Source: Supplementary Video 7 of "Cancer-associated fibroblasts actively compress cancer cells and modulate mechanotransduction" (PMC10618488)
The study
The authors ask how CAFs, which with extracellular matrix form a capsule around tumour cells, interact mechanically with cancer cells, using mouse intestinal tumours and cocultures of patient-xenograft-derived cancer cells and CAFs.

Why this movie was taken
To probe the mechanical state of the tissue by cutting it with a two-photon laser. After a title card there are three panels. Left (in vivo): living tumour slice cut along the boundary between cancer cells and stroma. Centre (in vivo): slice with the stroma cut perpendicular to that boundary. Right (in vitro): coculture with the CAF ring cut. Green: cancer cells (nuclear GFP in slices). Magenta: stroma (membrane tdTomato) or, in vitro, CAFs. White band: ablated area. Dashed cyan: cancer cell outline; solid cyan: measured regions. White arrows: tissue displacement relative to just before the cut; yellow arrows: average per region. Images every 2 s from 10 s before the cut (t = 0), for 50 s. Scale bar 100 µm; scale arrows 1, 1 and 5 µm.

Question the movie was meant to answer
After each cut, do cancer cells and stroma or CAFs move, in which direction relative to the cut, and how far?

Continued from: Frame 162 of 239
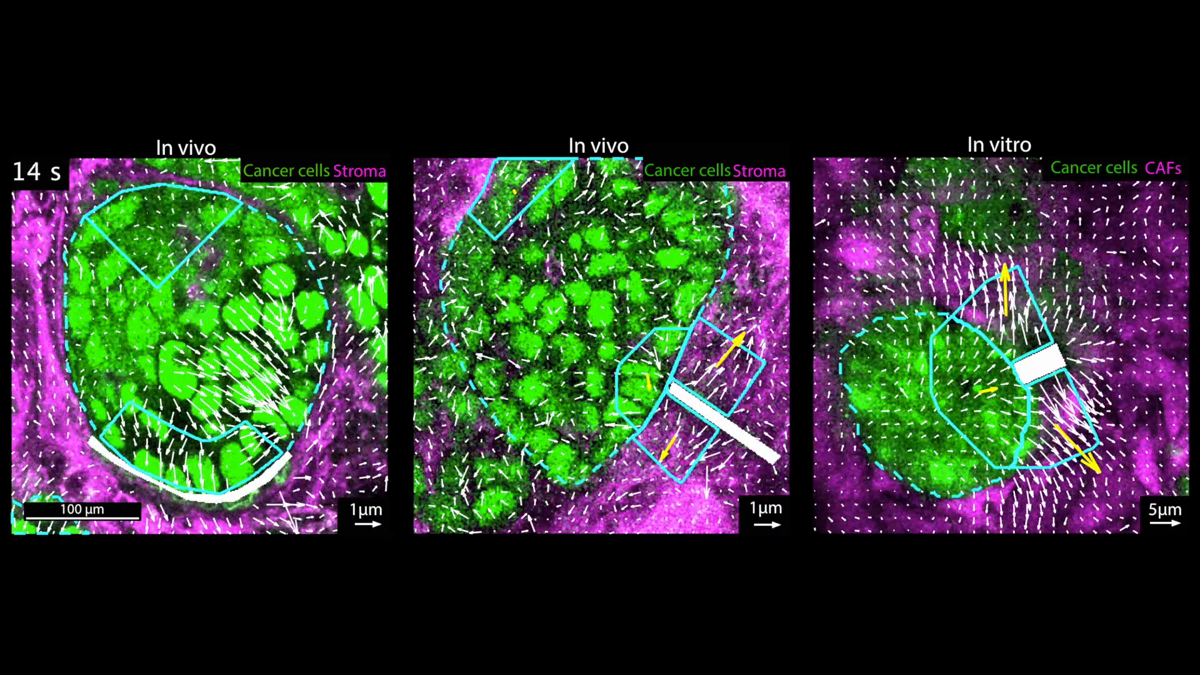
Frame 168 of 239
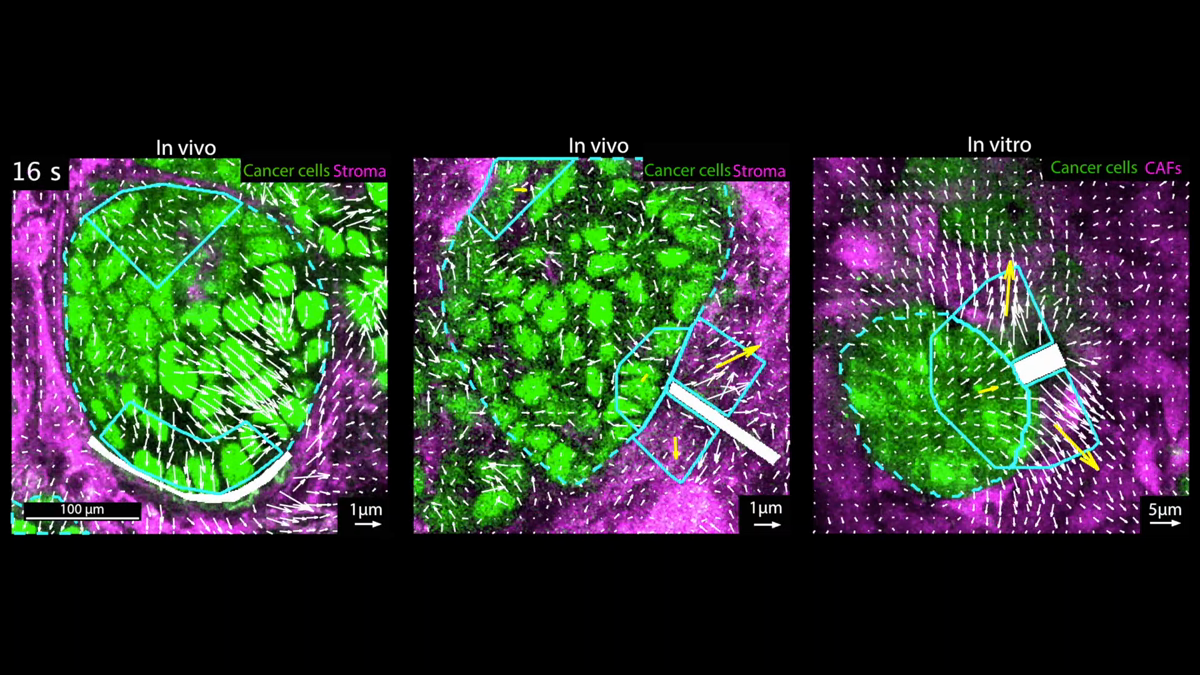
The cut stroma and ring stay near their new mechanical balance, while the nest creeps on toward the boundary cut. There the deeper cancer cells have shifted by about 2.5 µm and the marginal row by about 1.6 µm, with no sign of stopping. The flanking stroma still points away from the cut end along the border, by roughly 0.7 µm, which supports retraction of the severed capsule. The cancer cells beyond it, however, have changed direction, with some now converging, so my suggestion that they were being dragged along looks weak.

In vitro, the CAF flanks stay parted by about 9 and 10 µm and the cancer cells remain between 3 and 4 µm toward the gap. The ring shows no rebound, as expected once its elastic recoil is spent.

Beside the perpendicular cut, the two stromal flanks still oppose each other across the gap, at just under 2 µm and just under 1 µm, but both now tilt away from the tumour. That shared sideways component is probably a small slice shift, since it is within the pre-cut noise; the parting is the stress signal.

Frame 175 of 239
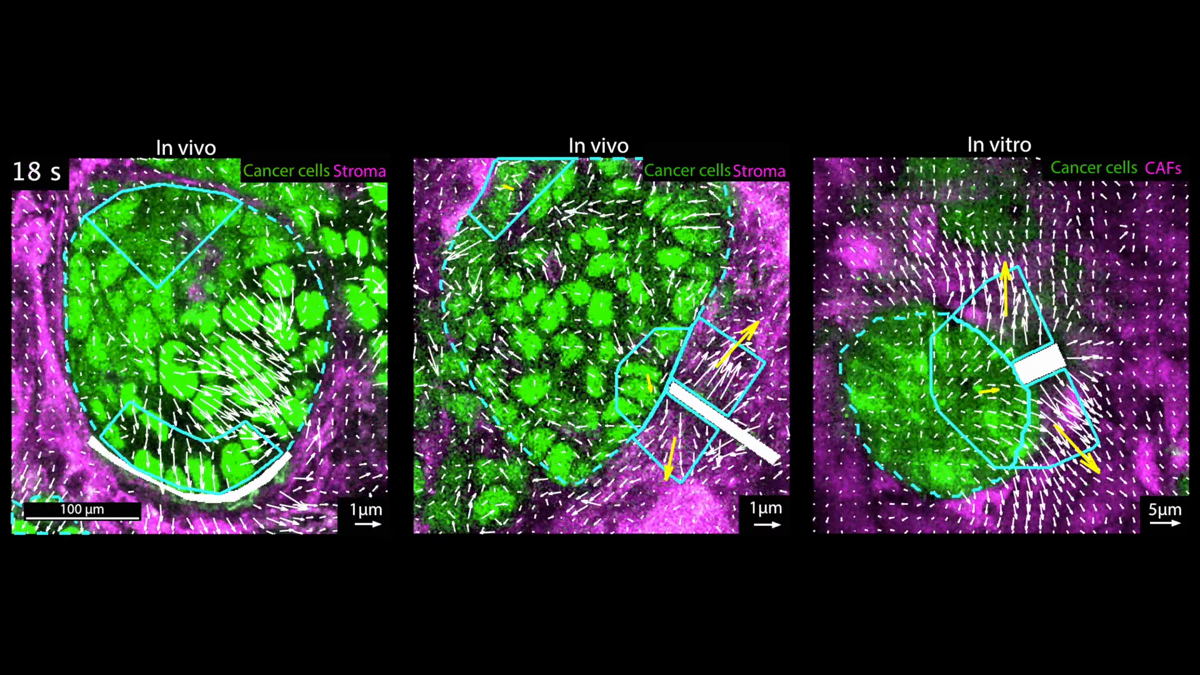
The tension reading for the stroma firms up while the nest keeps relaxing toward the boundary cut. Beside the perpendicular cut, the two stromal flanks again retract more nearly along the tumour border, at about 2.4 µm and 1.7 µm. The sideways tilt they shared 2 s earlier is smaller, so it was probably slice jitter or tracking error, as was the apparent weakening of the smaller flank. The adjacent cancer region changes direction again at only 0.7 µm, still within noise.

Behind the boundary cut, the deeper cancer cells have moved nearly 3 µm toward the opening and the marginal row about 1.7 µm, while the far pole stays quiet, so decompression is still under way. The stroma beside this nest keeps its displacement along the border, away from the cut end, at about 0.8 µm. Capsule retraction there remains plausible, and the cancer cells beyond it do not follow consistently.

In vitro, the severed CAF ring stays open at about 9 and 11 µm per flank, without rebound.

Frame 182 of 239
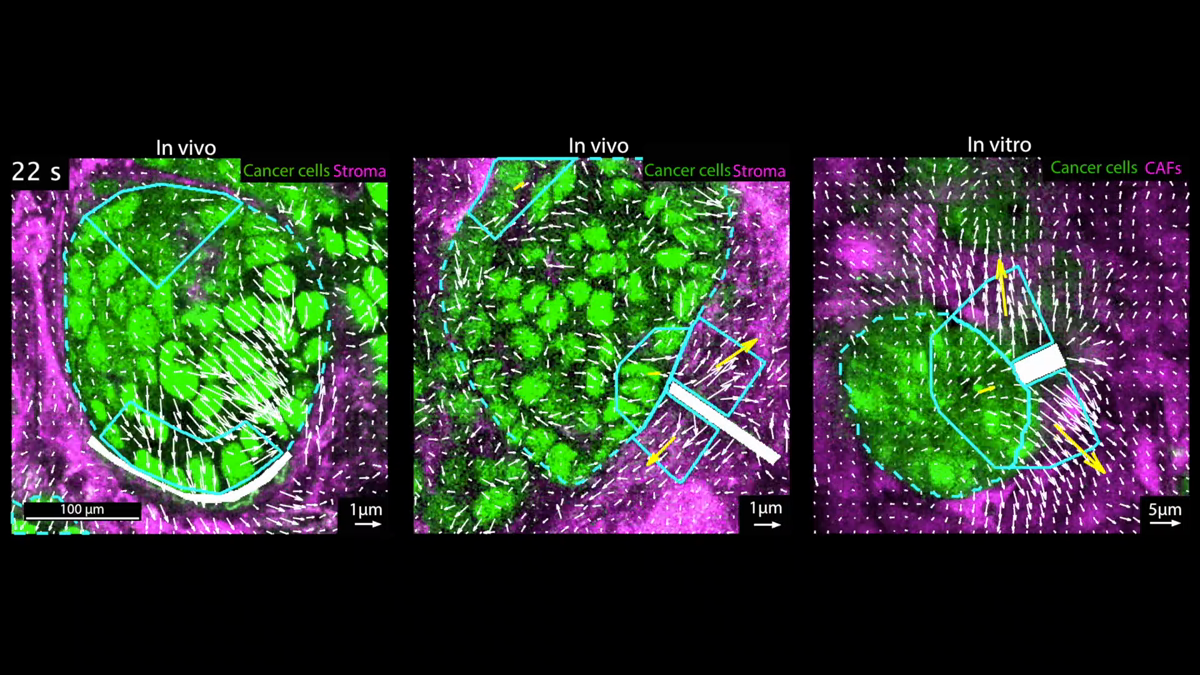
The nest behind the boundary cut is still expanding into the opening: by 22 s its deeper cancer cells have shifted by about 3 µm and the marginal row by about 2 µm, while the far pole stays quiet. Some deep nuclei have now crowded toward the cut end, where cells beside the uncut border move much less. Stroma past that end continues along the border away from the cut, now by about 1 µm. Its slow, one-way increase favours retraction of the severed capsule over local drift, though the cancer cells beyond change direction again and do not follow.

The stroma beside the perpendicular cut remains parted. One flank averages about 2 µm throughout, while its partner drops to just under 1 µm at 20 s and returns to about 1.5 µm at 22 s, now pointing almost directly opposite. Fluctuation of this size is within the pre-cut noise, so I would not read it as the stroma relaxing and contracting again.

In vitro, the CAF flanks hold at about 9 and 11 µm and the cancer cells near 3 µm toward the gap, so the ring has not rebounded.

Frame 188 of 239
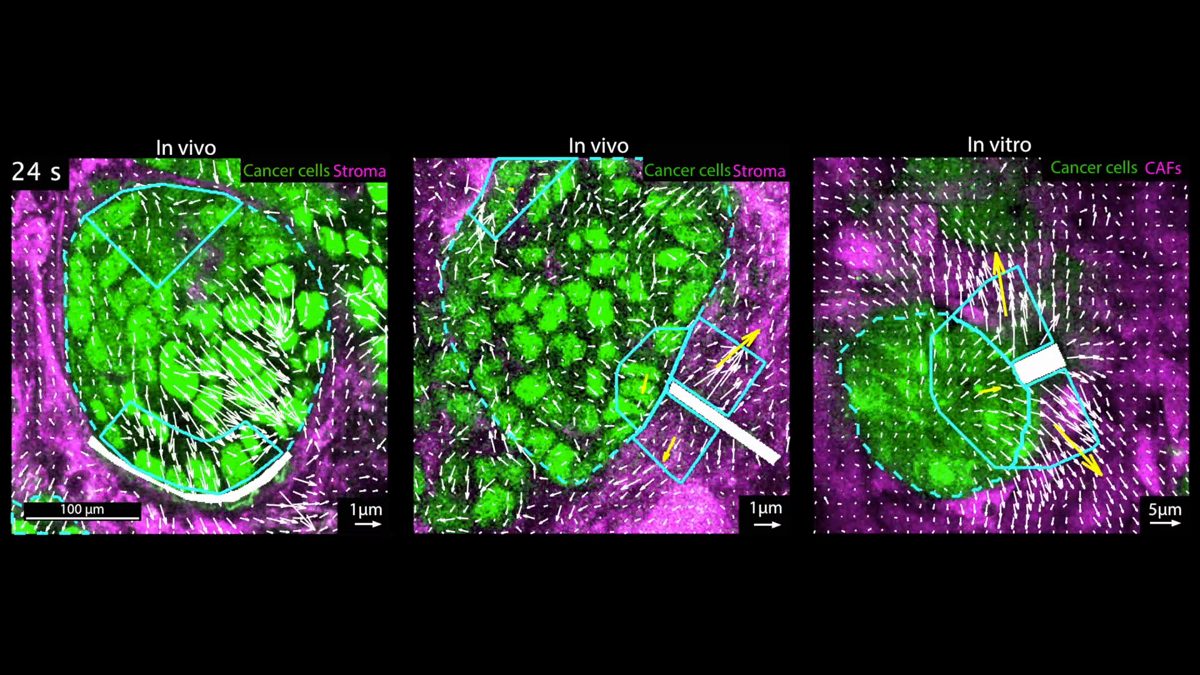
The cancer cells beside the perpendicular cut still show no clear response of their own. Their regional average swings from pointing across the tumour border to lying roughly along it in 2 s, at about 0.5–0.7 µm. Cells being decompressed or dragged by retracting stroma should keep a steadier direction, so most of this is probably jitter or tracking error. Since the cut, though, these averages have leaned slightly toward it in most steps, by a few tenths of a micrometre, so a small response is not excluded.

The stroma itself remains parted, at about 2 µm on one flank and 1 µm on the other. The smaller flank has turned away from exact opposition, so the near-perfect alignment at 22 s was partly chance; the lasting separation is what supports released tension.

Behind the boundary cut, cancer cells continue slowly toward the opening, by about 3 µm in the deeper group and just over 2 µm in the marginal row, while the far pole stays quiet. In vitro, the CAF flanks are now nearly even at about 11 µm each: the flank that recoiled less at first has kept creeping. The cancer cells are near 4 µm toward the gap, without rebound.

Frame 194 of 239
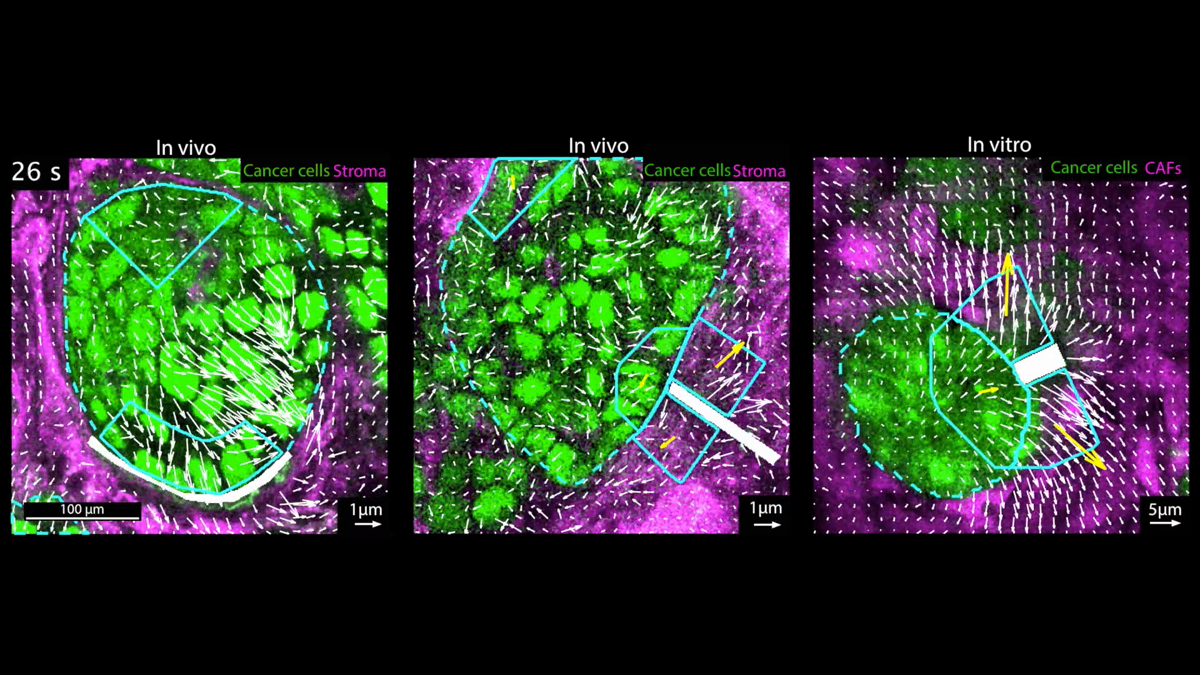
The stroma beside the perpendicular cut stays parted, but its measured retraction weakens on both sides at once. One flank falls from about 2 to roughly 1.4 µm and its partner from about 1 to 0.7 µm, still pointing in nearly opposite directions. A whole-slice shift would not shorten both, so slight re-closure is possible. However, it appears within one 2 s step and each change is within the pre-cut noise, so a tracking error is more likely unless it persists. The adjacent cancer cells again average only about 0.6 µm and show no clear response of their own.

Behind the boundary cut, the deeper cancer cells have now moved more than 3 µm toward the opening and the marginal row just over 2 µm. Stroma just past one cut end still points along the border, away from the cut. A few local displacements there look stronger, but the average is about the same as in the last steps, near 1 µm, so retraction of the severed capsule remains supported without a new jump.

In vitro, the CAF flanks hold at about 10 and 11 µm and the cancer cells at just over 3 µm toward the gap, so the ring shows no matching re-closure.

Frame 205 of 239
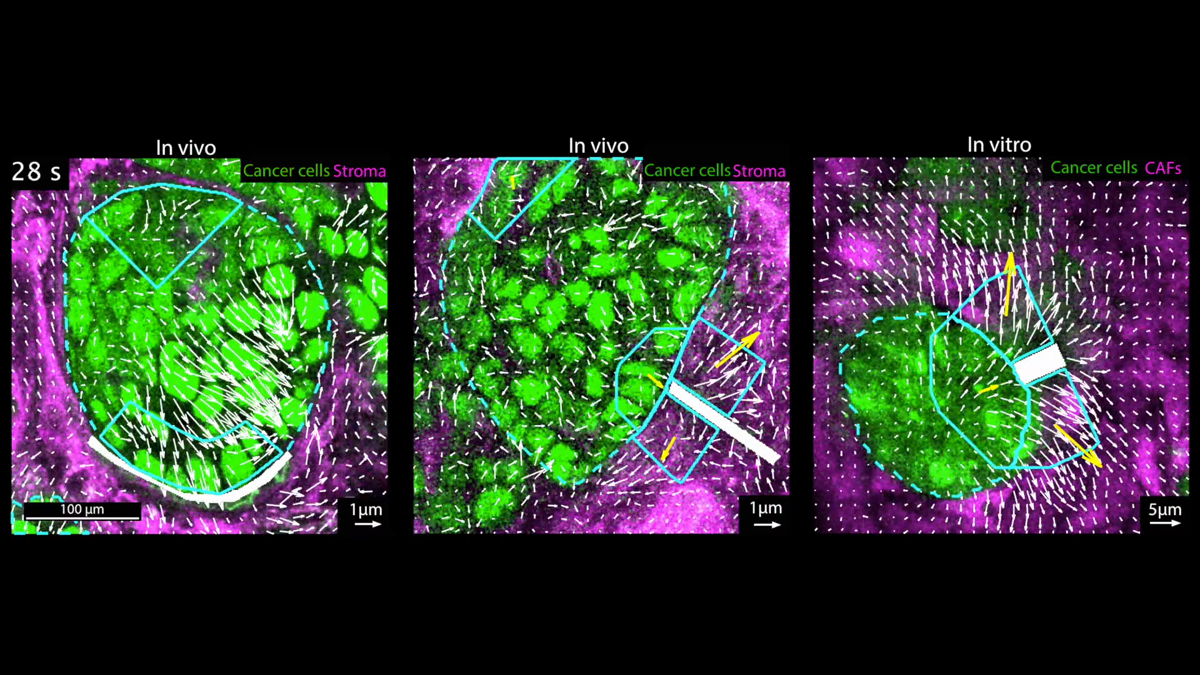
The stroma beside the perpendicular cut has not re-closed: its retraction returns to about 2.1 µm on one flank and 1 µm on the other within one 2 s step, so the weakening I raised at 26 s was probably tracking error. Tissue that had relaxed or healed would not be expected to spring back without a new cut. The two flanks still part, although the smaller one again turns away from exact opposition.

The adjacent cancer cells now average about 0.8 µm toward the cut. This is the direction expected of decompression and it matches the slight lean in earlier steps, but any one reading is within the pre-cut noise.

Behind the boundary cut, the nest's advance is slowing but has not stopped: the deeper cells are now between about 2 and 5 µm toward the opening and the marginal row about 2.5 µm. Stroma past the cut end keeps about 1 µm of displacement along the border, away from the cut.

In vitro, the CAF flanks hold at about 10 µm each and the cancer cells at just over 3 µm toward the gap, without clear rebound.

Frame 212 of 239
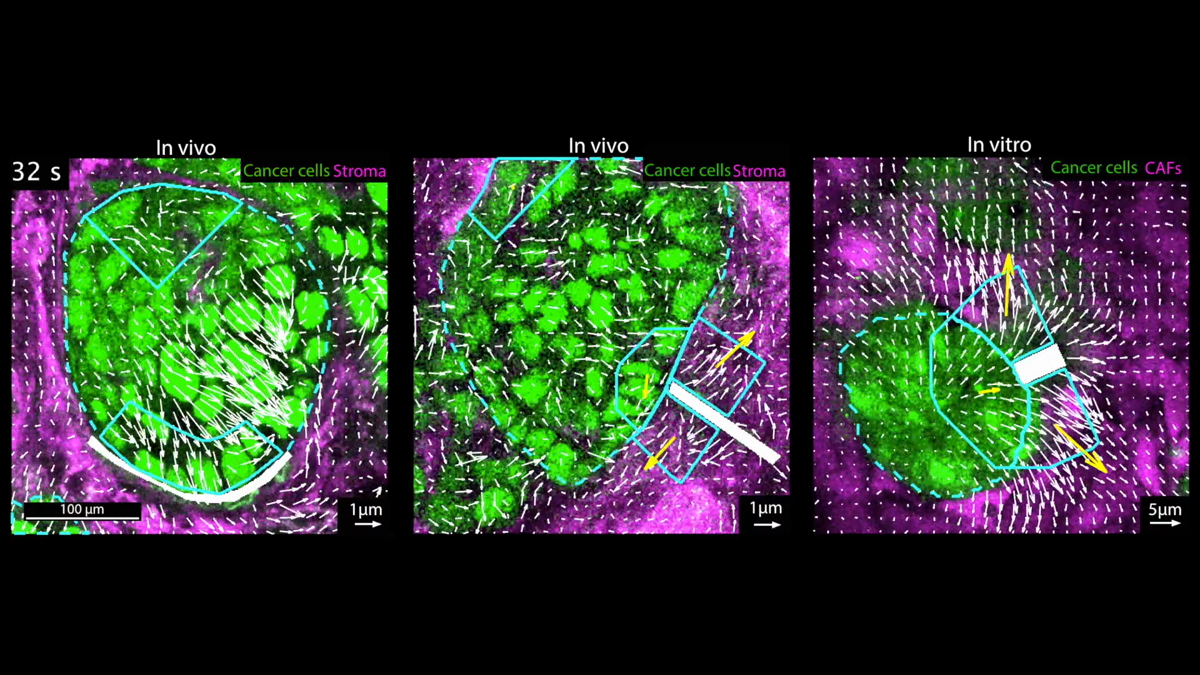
The stroma beside the perpendicular cut remains parted. One flank stays near 2 µm, while its partner dips to about 0.5 µm at 30 s, then reads 1.7 µm at 32 s, again almost opposite its neighbour. Elastic stress already released should not come and go like this, so the swing is probably tracking error or slice jitter rather than renewed contraction.

The adjacent cancer cells still average about 0.9 µm roughly toward the cut at 30 s, then rotate at 32 s to lie more along the tumour border. At 30 s the distant cancer region points the same way, then falls almost to zero. A transient slice shift therefore explains the 30 s reading at least as well as decompression.

Behind the boundary cut, the deeper cancer cells are now about 3.5–4 µm toward the opening and the marginal row between 2 and 3 µm, so they have moved about twice as far as at 10 s. Most of that came after the stroma outside the cut had stopped recoiling, which points to slow, viscous expansion of the nest. In vitro, the CAF flanks hold at about 10 and 11 µm and the cancer cells near 4 µm toward the gap, without rebound.

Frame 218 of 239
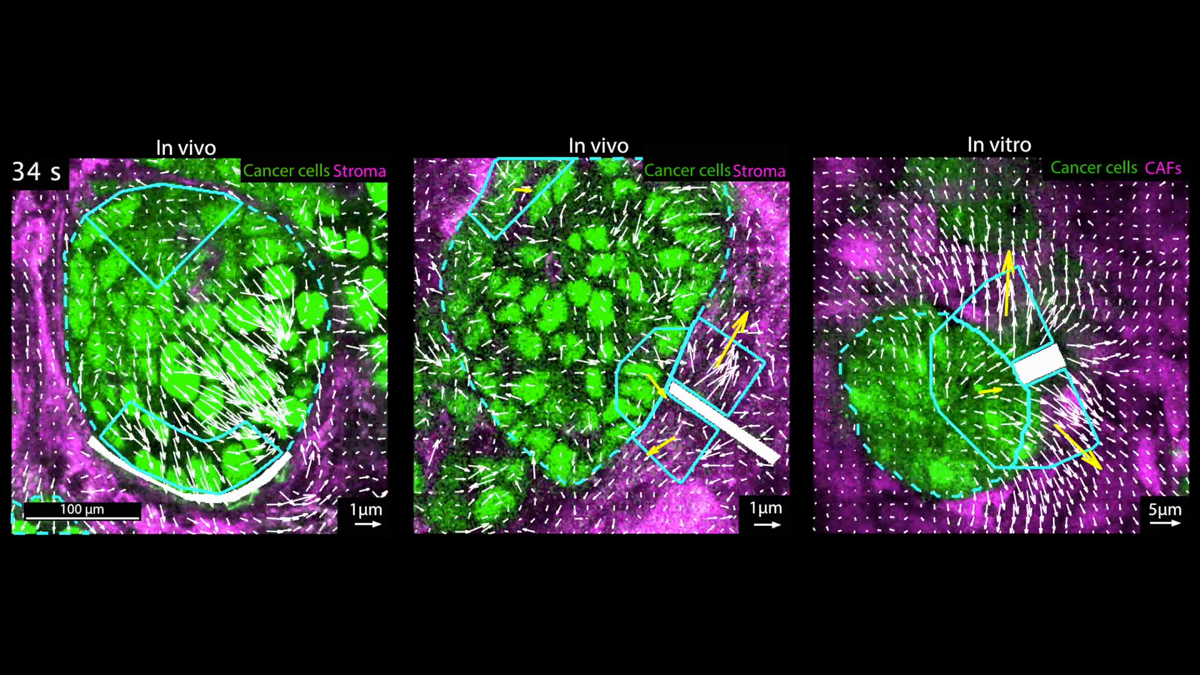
The stroma beside the perpendicular cut remains open. One flank averages about 2.4 µm and now points almost straight along the tumour border, while its partner falls back to about 1.3 µm and tilts toward the tumour. Because one lengthens as the other shortens, these changes look like tracking error or slice jitter on top of a lasting retraction, not renewed contraction.

The adjacent cancer cells swing back toward the cut, averaging just over 1 µm, as decompression would predict. The distant cancer region shifts in a partly similar direction at about 0.6 µm, and cancer cells further along the same border now point inward, so this single reading is not proof. Still, the return to this direction strengthens the case for a small response.

Behind the boundary cut, the cancer cells continue their slow advance: the marginal row is now about 3 µm toward the opening and the deeper cells about 4–5 µm, with the far pole much quieter. In vitro, the severed CAF ring holds at about 11 µm per flank and the cancer cells near 4 µm toward the gap, without rebound.

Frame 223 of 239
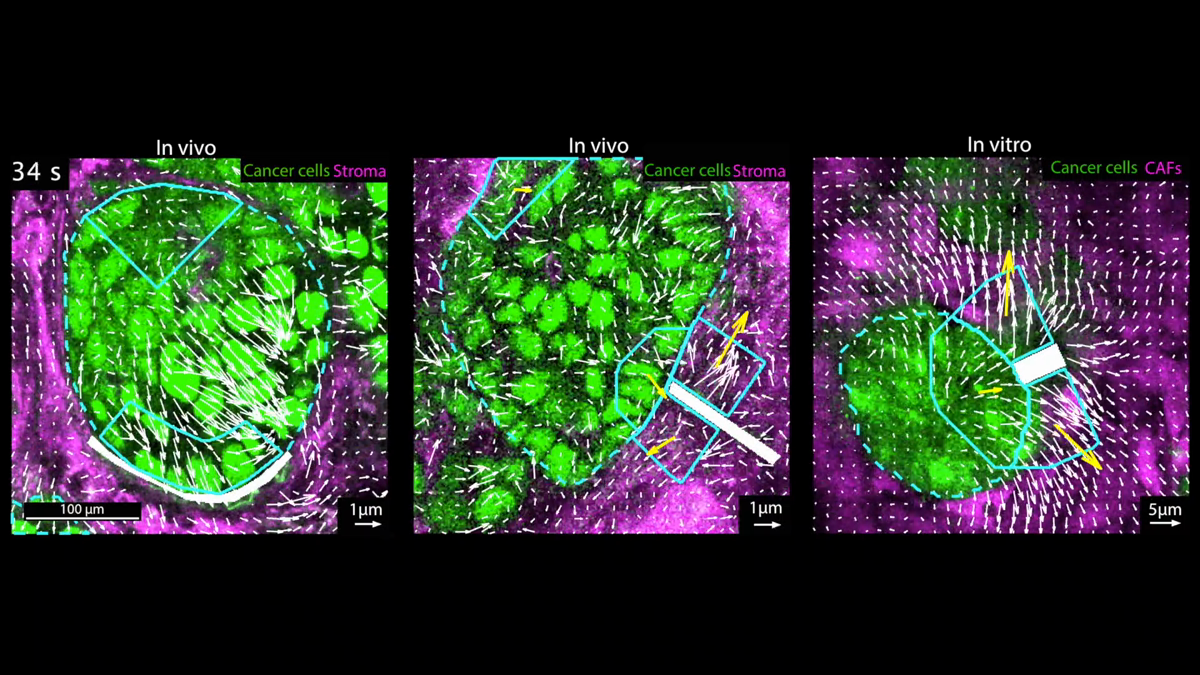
The system has not advanced: the clock stays at 34 s and every displacement is unchanged, so this interval adds no evidence of further recoil, re-closure or contraction. In particular, it cannot test whether the roughly 1 µm shift of cancer cells toward the perpendicular cut persists.

The held moment does show how far the coculture's released tension reaches. CAFs beyond the measured flank are also displaced away from the cut, by less with distance, as expected if the ring is mechanically coupled to its neighbours and resisted by friction or adhesion. Cancer cells near the cut shift toward the gap, but those on the adjoining side of the cluster point outward toward the retracting CAFs, and the cells farthest from the cut barely move. My description of the cancer cells as moving toward the gap therefore holds for the measured region only. The others were probably dragged by adhesion to the retracting CAFs or expanded as squeezing eased there, and this field cannot separate the two.

